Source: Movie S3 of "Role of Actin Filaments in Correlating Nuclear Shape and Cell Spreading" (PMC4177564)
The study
The authors measure the spread area of mouse mesenchymal stem cells (mMSCs) and the projected area of their nuclei under many conditions (gels of different stiffness, spreading over time, detachment, drugs acting on the cytoskeleton, changes to the nucleus, outside load) and ask how the two areas relate.

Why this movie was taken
It belongs to the cytoskeleton drug experiments. Live cells, mMSCs according to the text, are filmed in Latrunculin-A, a drug used to disrupt actin filaments. The paper used 80 nM and 0.67 µM; which one applies here is missing from the available caption. The actin drug experiments were done on fibronectin-coated glass coverslips. The image is a single greyscale panel that looks like phase contrast, with no fluorescent marker. The printed clock runs from 00:00:00 to 00:30:00 (30 min, 91 frames, so about 20 s apart). Whether the drug was added before or at time zero is not stated. Scale bar 10 µm.

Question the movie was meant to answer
Does Latrunculin-A change the cells' shape and spread area over 30 min, and if so, how and when?

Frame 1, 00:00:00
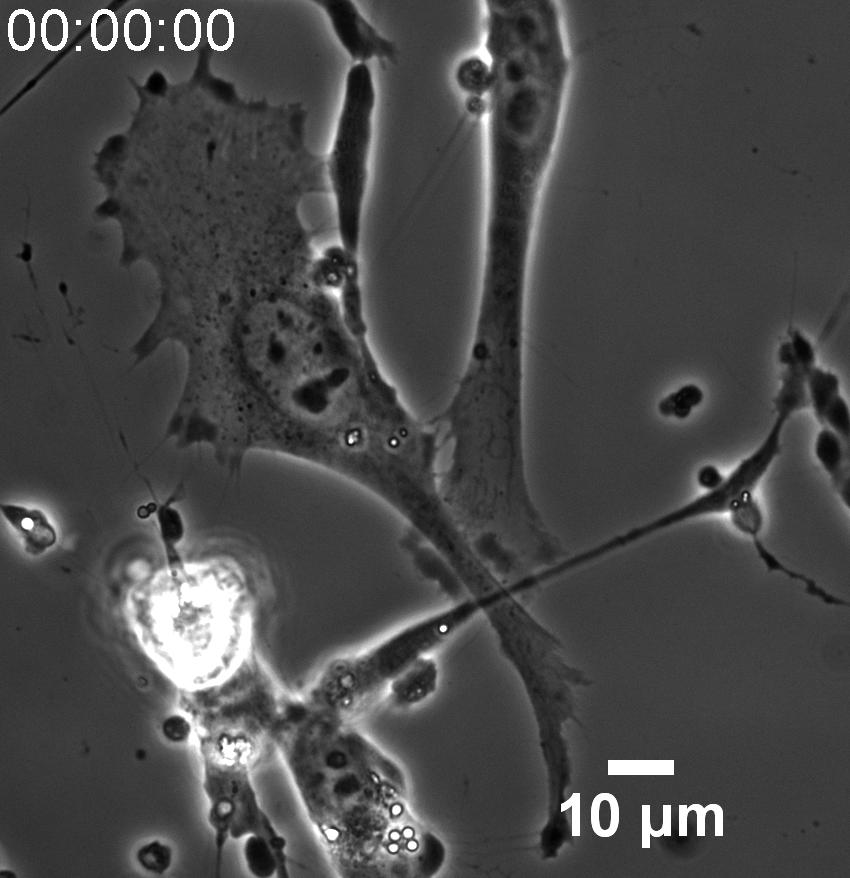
These mesenchymal stem cells hold themselves flat by balancing forces: integrins grip the substrate (fibronectin-coated glass in this experiment set), actin polymerisation pushes the edge outward, and actomyosin bundles pull inward against the adhesions. In spread cells generally, that actin network also helps flatten the nucleus, which is why the study compares spread area with nuclear area. Latrunculin-A binds actin monomers and keeps them from polymerising, so filaments that turn over are not replaced. The test is whether cells then lose their spread shape gradually, collapse, or stay pinned by their adhesions.

At clock zero the largest cell is still widely spread, thin enough that its oval nucleus and dense nucleoli show clearly. Its margin bows inward between pointed tips, with a long smooth concave edge toward its tail, as expected of a cortex under tension between anchored points. Small dense lumps sit at several tips, and no broad, smooth lamellipodium is evident. That could be early drug action or ordinary retraction; one frame cannot say, since the time of drug addition is unknown. Neighbouring cells are drawn out into long processes, while one cell is already rounded and strongly refractile, so thick and poorly spread, whether from the drug, division or poor health.

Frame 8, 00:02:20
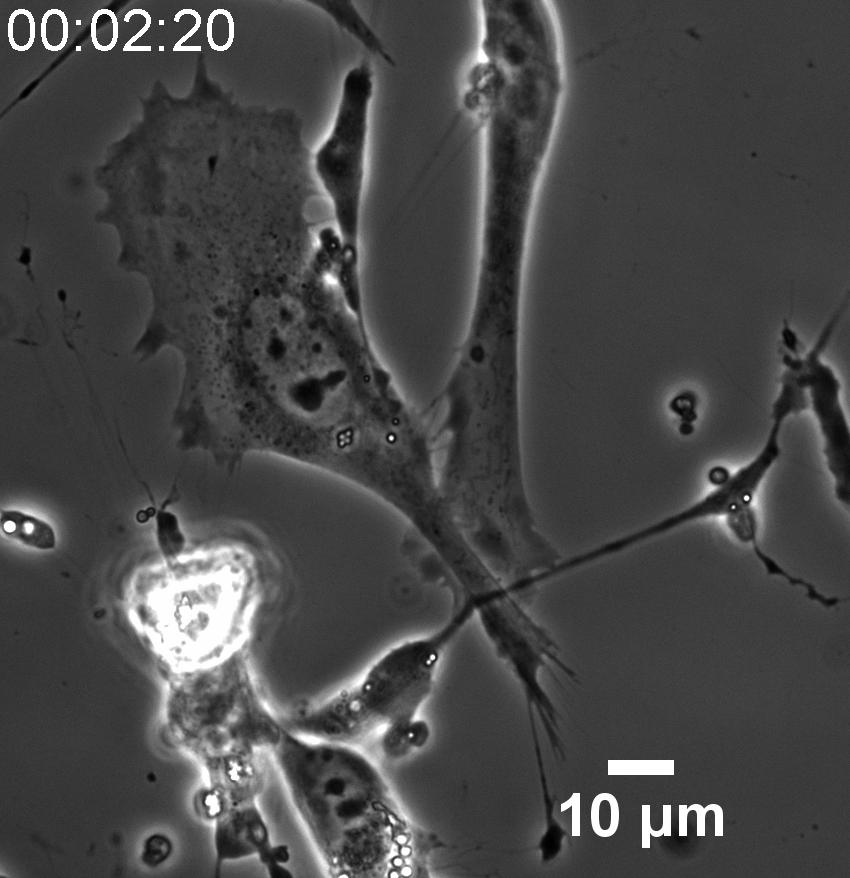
The large cell is losing its tail while its broad front stays pinned, so its spread shape is failing locally. Over the second minute the tail's cytoplasm narrows and withdraws some 20 µm toward the cell body. It leaves a thread to a still-anchored knob and a fan of fine retraction fibres, so the adhesions outlast the cytoplasm pulled off them. Residual actomyosin tension probably drives this once actin there is no longer replenished, although undrugged cells also retract tails.

At the front, the pointed outline barely moves, but most of the dense lumps at its tips have thinned away. They were therefore transient thickenings, perhaps small ruffles or blebs, rather than the anchors themselves. The nucleus shows no clear change.

Slender neighbours respond too: the one alongside the large cell pulls away from the process above it and bulges mid-length, and the lower one thickens into a spindle while its long process stays taut. The rounded cell changes contour without respreading.

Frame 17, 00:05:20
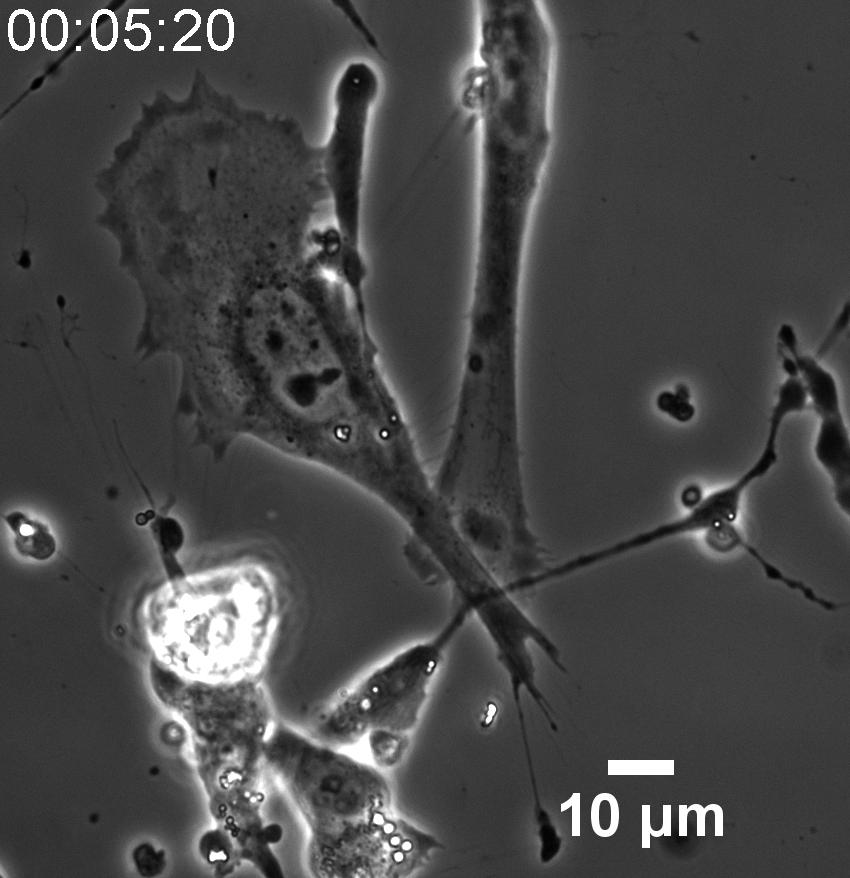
The large cell is now giving up its spread area slowly, edge by edge. Its tail withdraws little further, while the fine retraction fibres there gather into a few thicker prongs. Along the flank nearest the rounded cell, the margin withdraws between points that hold, deepening the concave arcs. This fits tension pulling cortex inward between surviving adhesions while protrusion fails to refill the gaps. The rest of the front changes little, and the nucleus has crept only about 1 µm frontward.

The tall neighbour also pulls a thin skirt off its base, leaving fibres. Swellings become more distinct along the thin cell at the far side. In other cells, Latrunculin-A causes such pearling as membrane tension overcomes a weakened cortex, so that is a likely cause here.

The rounded cell repeatedly shifts its bulge from side to side without spreading, and the bottom cell pushes out and takes back rounded blebs on its outer flank, so cortex in both probably still contracts, though dying cells can bleb similarly. The slender neighbour's end-knob swells, briefly blebs, drains as its middle widens, and returns, so cytoplasm probably shuttles along the cell.

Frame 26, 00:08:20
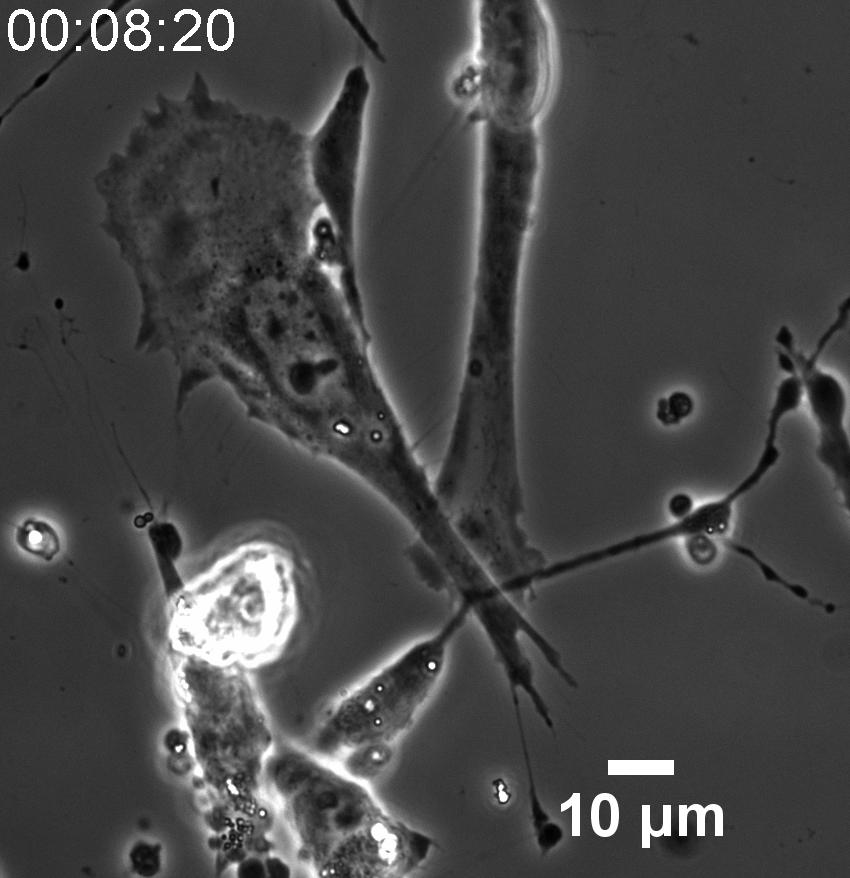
The large cell keeps losing area along the flank facing the rounded cell, and the retreat now reaches toward its nucleus. A corner of thin cytoplasm there pulls in, leaving one dark prong with a trailing fibre and a lumpier, denser margin, so some of the cytoplasm is probably piling up as the edge withdraws. The leading points still hold. The nucleus stays oval but shifts about 2 µm toward the front over these three minutes, so forces inside the cell are no longer balanced around it.

Contraction has not been abolished. The slender neighbour swells at mid-length when its end-knob empties, and the knob refills as the middle thins, before the pattern reverses again. One of the lower cells also surges outward and falls back within about a minute. Residual actomyosin squeezing cytoplasm through an unevenly weakened cortex would produce both.

By eight minutes the tall neighbour's upper body has formed a smooth, refractile bulge, meaning local thickening, perhaps a large bleb. The rounded cell still shifts without respreading.

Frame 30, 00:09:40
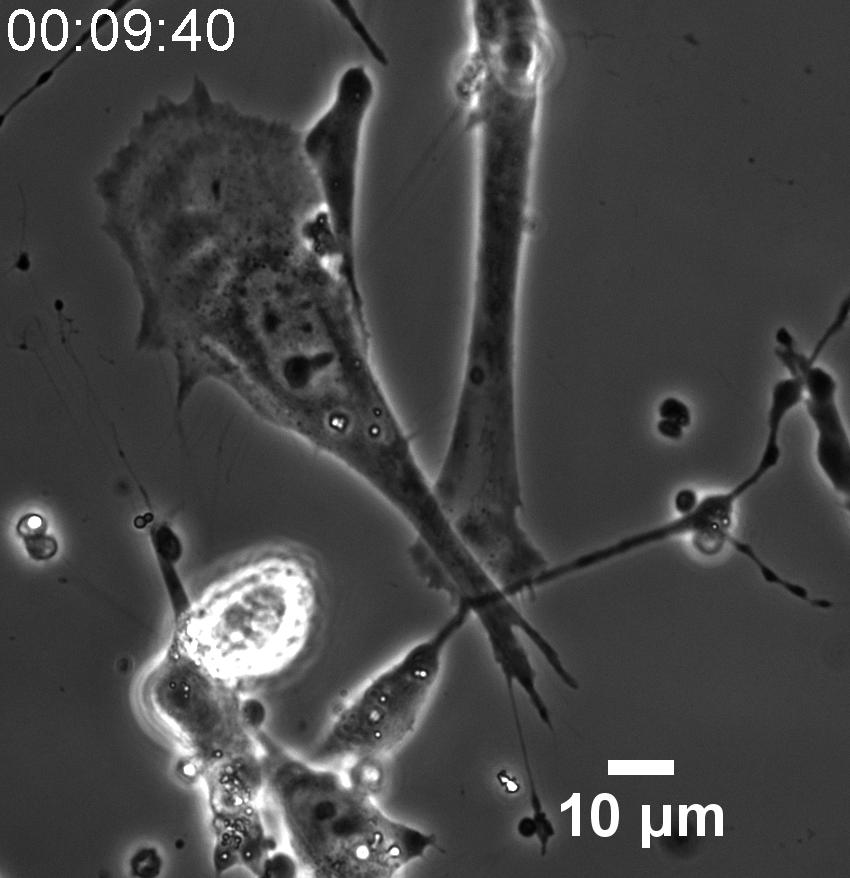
Actomyosin still squeezes these cells strongly, but the force now reshapes them more than it moves them. The cell beneath the rounded one pushes a broad, refractile bulge from its upper outer flank within about 40 s, and its lower body narrows as the bulge persists. By the end a small dark bleb also sits on the opposite flank. Cytoplasm is probably driven out wherever the cortex is weakest.

The tall neighbour's smooth bulge holds until about 09:20, then shrinks to a smaller rounded remnant, which supports the bleb reading: enough cortex seems to re-form to pull it back. The slender neighbour refills its end-knob as its middle narrows, leaving a shoulder, so its shuttling continues.

The large cell loses little area. Its lumpy flank smooths into a taut arc and its front points hold, but faint curved bands sharpen in the lamella ahead of the nucleus, perhaps folds as the thin sheet slackens or is compressed. The nucleus keeps its outline but advances about another 1 µm toward those bands, so it may be helping to compress the sheet ahead of it.

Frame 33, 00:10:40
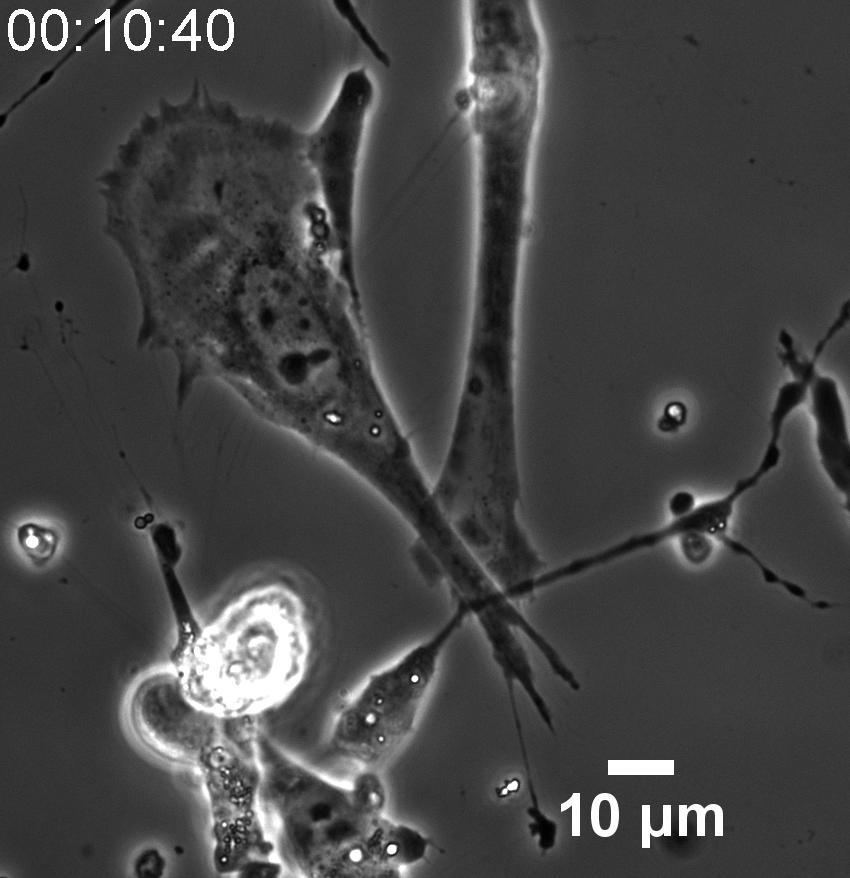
Contractile pressure is concentrating the cell under the rounded one into a single bleb. Its broad bulge pushes farther outward and rounds into a smooth, refractile dome by 10:20, then holds. The small dark bleb on its opposite flank disappears over the same interval. Cytoplasm probably flows to the weakest stretch of cortex while the cortex elsewhere recovers, though the rounded cell also shifts about 5 µm onto this cell and may be helping to squeeze it.

The tall neighbour takes back the remnant of its bleb, leaving only a slight swelling. This again suggests that some cortex can still re-form, so actin loss is probably partial. The slender neighbour's end-knob and shoulder shrink into a more even, tapered body as its cytoplasm redistributes again.

The large cell's front withdraws slightly between its points, which now stand out as sharper spikes, consistent with adhesions outlasting the edge between them. Several lamellar bands fade, so those folds were probably transient. Its spread area changes little, but its nucleus keeps moving frontward, at about 0.7 µm per minute.

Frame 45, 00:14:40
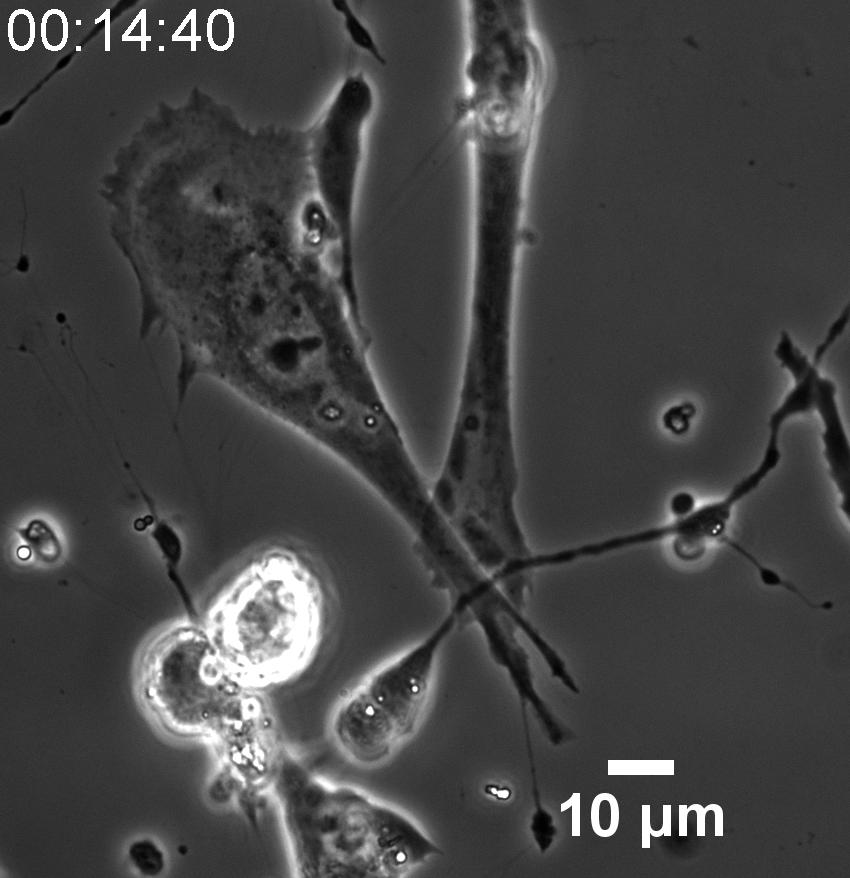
The cell beneath the rounded one now drives its granular contents into its bulge and nearly empties its lower half, mostly after 13:20. Until then its dome flexes but stays largely clear. By 14:00 granules fill it, and by 14:40 it is a thick, refractile body, while the lower body shrinks to a clump trailing short fibres. The process above drains to a thread behind its anchored knob. The bleb has therefore grown into a herniation of most of the cell, probably because contraction drove cytoplasm out faster than weakened anchorage could resist.

Nearby, the short spindle draws in its foot and becomes a smooth club on a taut stalk. In the far thin cell, several swellings on the lower branch give way to one larger bead, as expected if membrane tension drives pearling, and its body briefly turns refractile around 12:40.

The large cell responds differently at its two ends. Its leading edge withdraws slightly, and its nucleus and neighbouring granules move about 2.5 µm frontward without clear nuclear shrinkage. At the rear, the tail's broad prong thickens, advances some 4 µm along its old track and spreads a small thin flap, so refilling, and perhaps weak protrusion, remains possible there.

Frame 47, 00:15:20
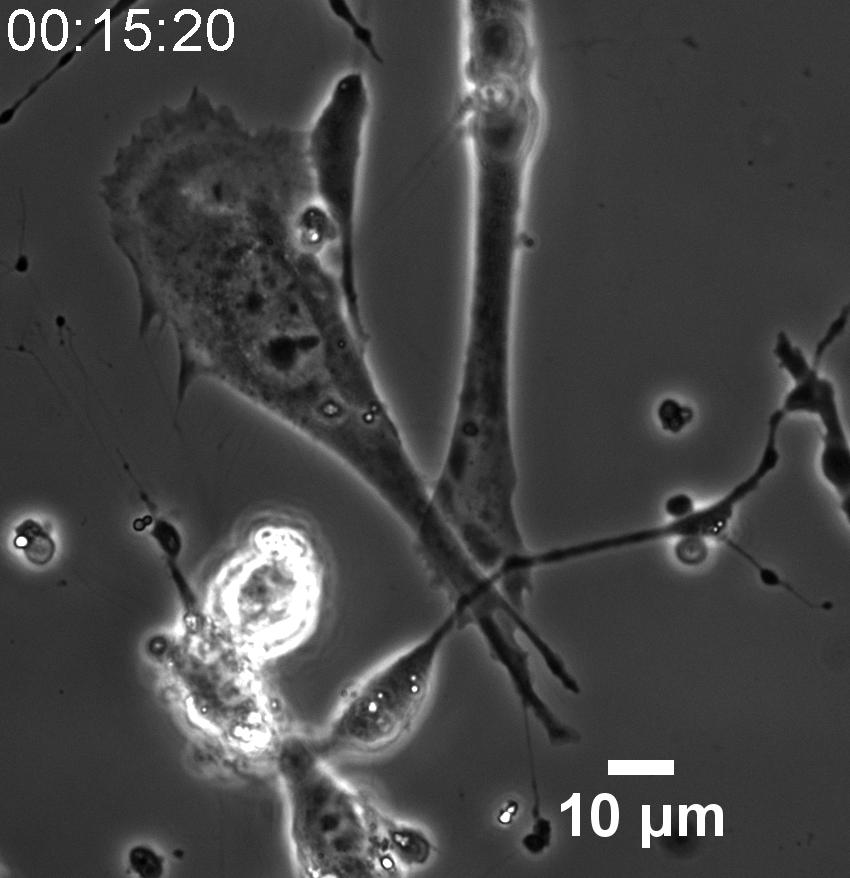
The cells' rounding proves reversible, so contraction is still pumping cytoplasm between parts of each cell rather than simply collapsing it. Within 20 s the cell beneath the rounded one empties its outer body back toward its lower clump. By 15:20 it is an elongated, lumpy mass with a small dark bleb where the swelling had been. The swelling was thus a large, temporary herniation.

The short spindle similarly refills its foot, reaching back to the cell at the bottom by 15:00. Cytoplasm probably flowed along the faint tether that still joined them at 14:40, since about 10 µm in 20 s is very fast for actin-driven spreading in the presence of the drug. That bottom cell's pointed corner swells into a dark, rounded lobe, as its own cytoplasm is squeezed into it; a fine fibre still runs on beyond the lobe, so the anchor may be intact.

The rounded cell pushes out a small apical bleb, and the branched neighbour of the far thin cell swells abruptly at mid-length. The large cell's outline and nucleus barely change, so its remaining adhesions still resist this contractility.

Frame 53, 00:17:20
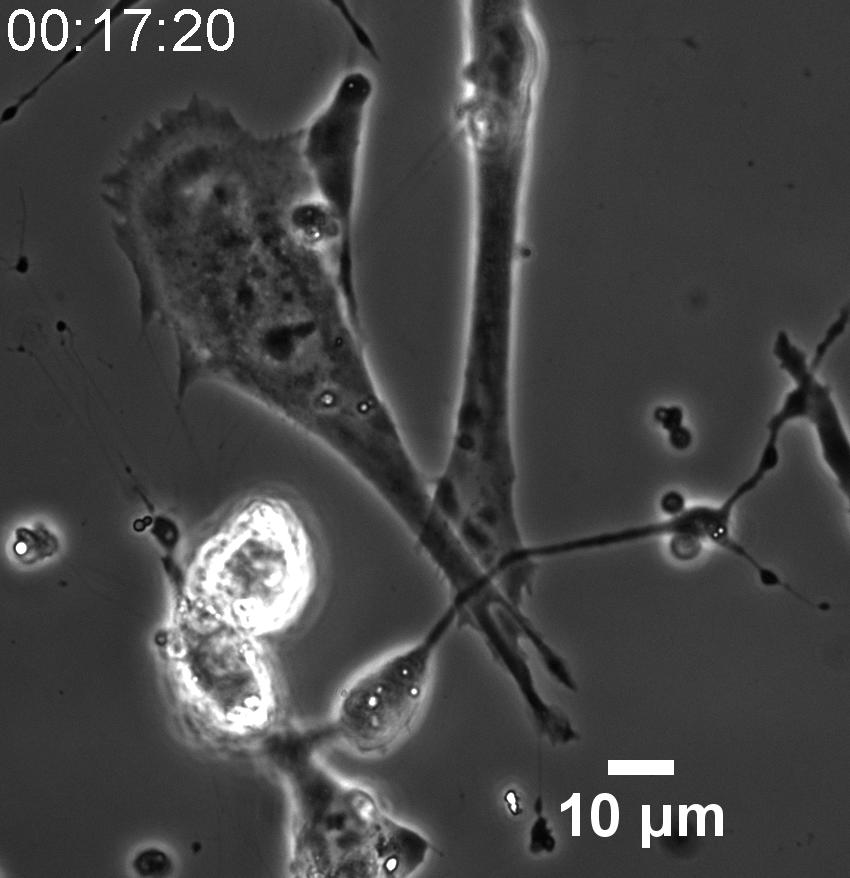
The cell beneath the rounded one now contracts as a whole instead of herniating at one weak spot. Its lumpy body gathers over two minutes into a compact, refractile oval, while only small blebs come and go along its outer flank. Residual actomyosin probably keeps pulling it inward, with enough cortex left to limit each bleb. The rounded cell resorbs its apical bleb within about 40 s but does not respread.

The cell at the bottom draws its dark lobe back out into a pointed corner with a fine fibre, so that anchor held throughout. The short spindle drains its foot again, becoming a teardrop on a thin bridge, and the slender neighbour refills its end-knob. The branched neighbour's swelling disappears by 16:00, so local swelling of these thin processes is reversible.

The large cell stays spread, though its front withdraws a little between sharpening spikes. Its nucleus and granules shift about another 2 µm frontward, suggesting an internal force imbalance rather than loss of spreading.

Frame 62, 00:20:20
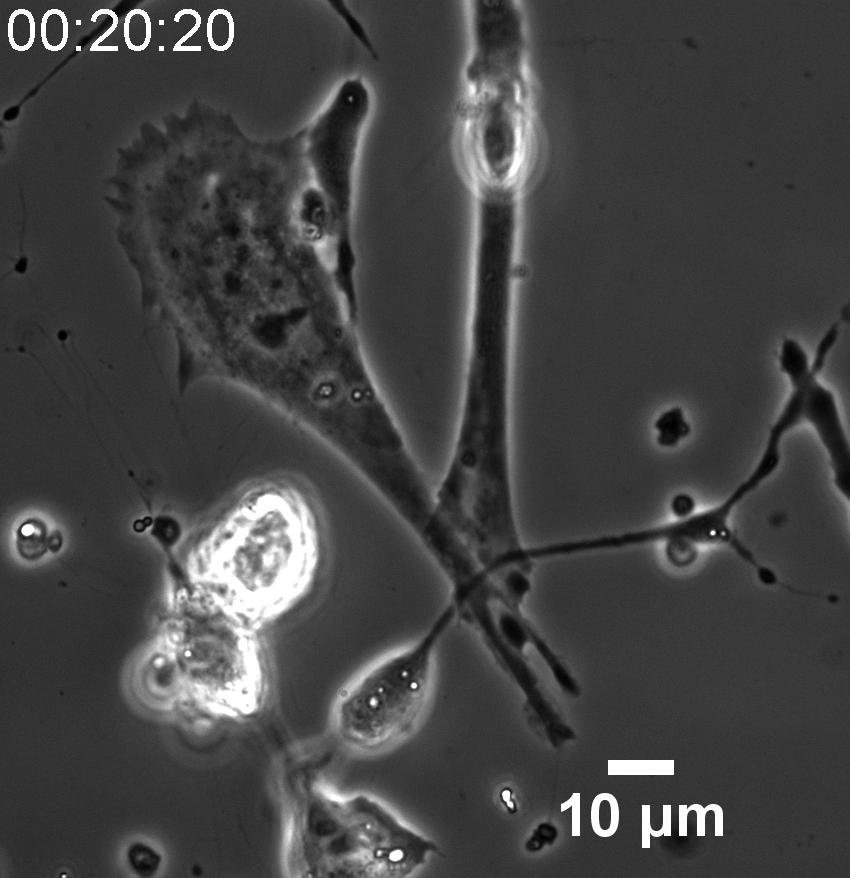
The cells keep squeezing cytoplasm through weak stretches of cortex, and the cell beneath the rounded one swings from compaction back to herniation. It turns lumpy by 18:00, blebs broadly along its outer flank, and by 20:00 carries a clear dome there.

The tall neighbour now joins in more strongly. Its upper body narrows as a refractile oval swelling with dense contents consolidates from about 19:20 and sits lower along the shaft. Contraction probably drives cytoplasm, perhaps with the nucleus, along it. Below, one dark bead forms in the corner of its tapering base and another in the film between the two prongs that the large cell's tail left behind. The two cells overlap there, so the second bead could belong to either; tension-driven pearling of thinned cytoplasm is a likely cause.

The bottom cell withdraws the dark neck it shared with the short spindle, mostly after 18:40, leaving a faint remnant and a thicker upper edge; its pointed corner holds.

The large cell's front recedes slightly between fixed spikes, and its internal granules again creep about 2 µm frontward. It stays spread, so slow marginal loss, not collapse, remains its response.

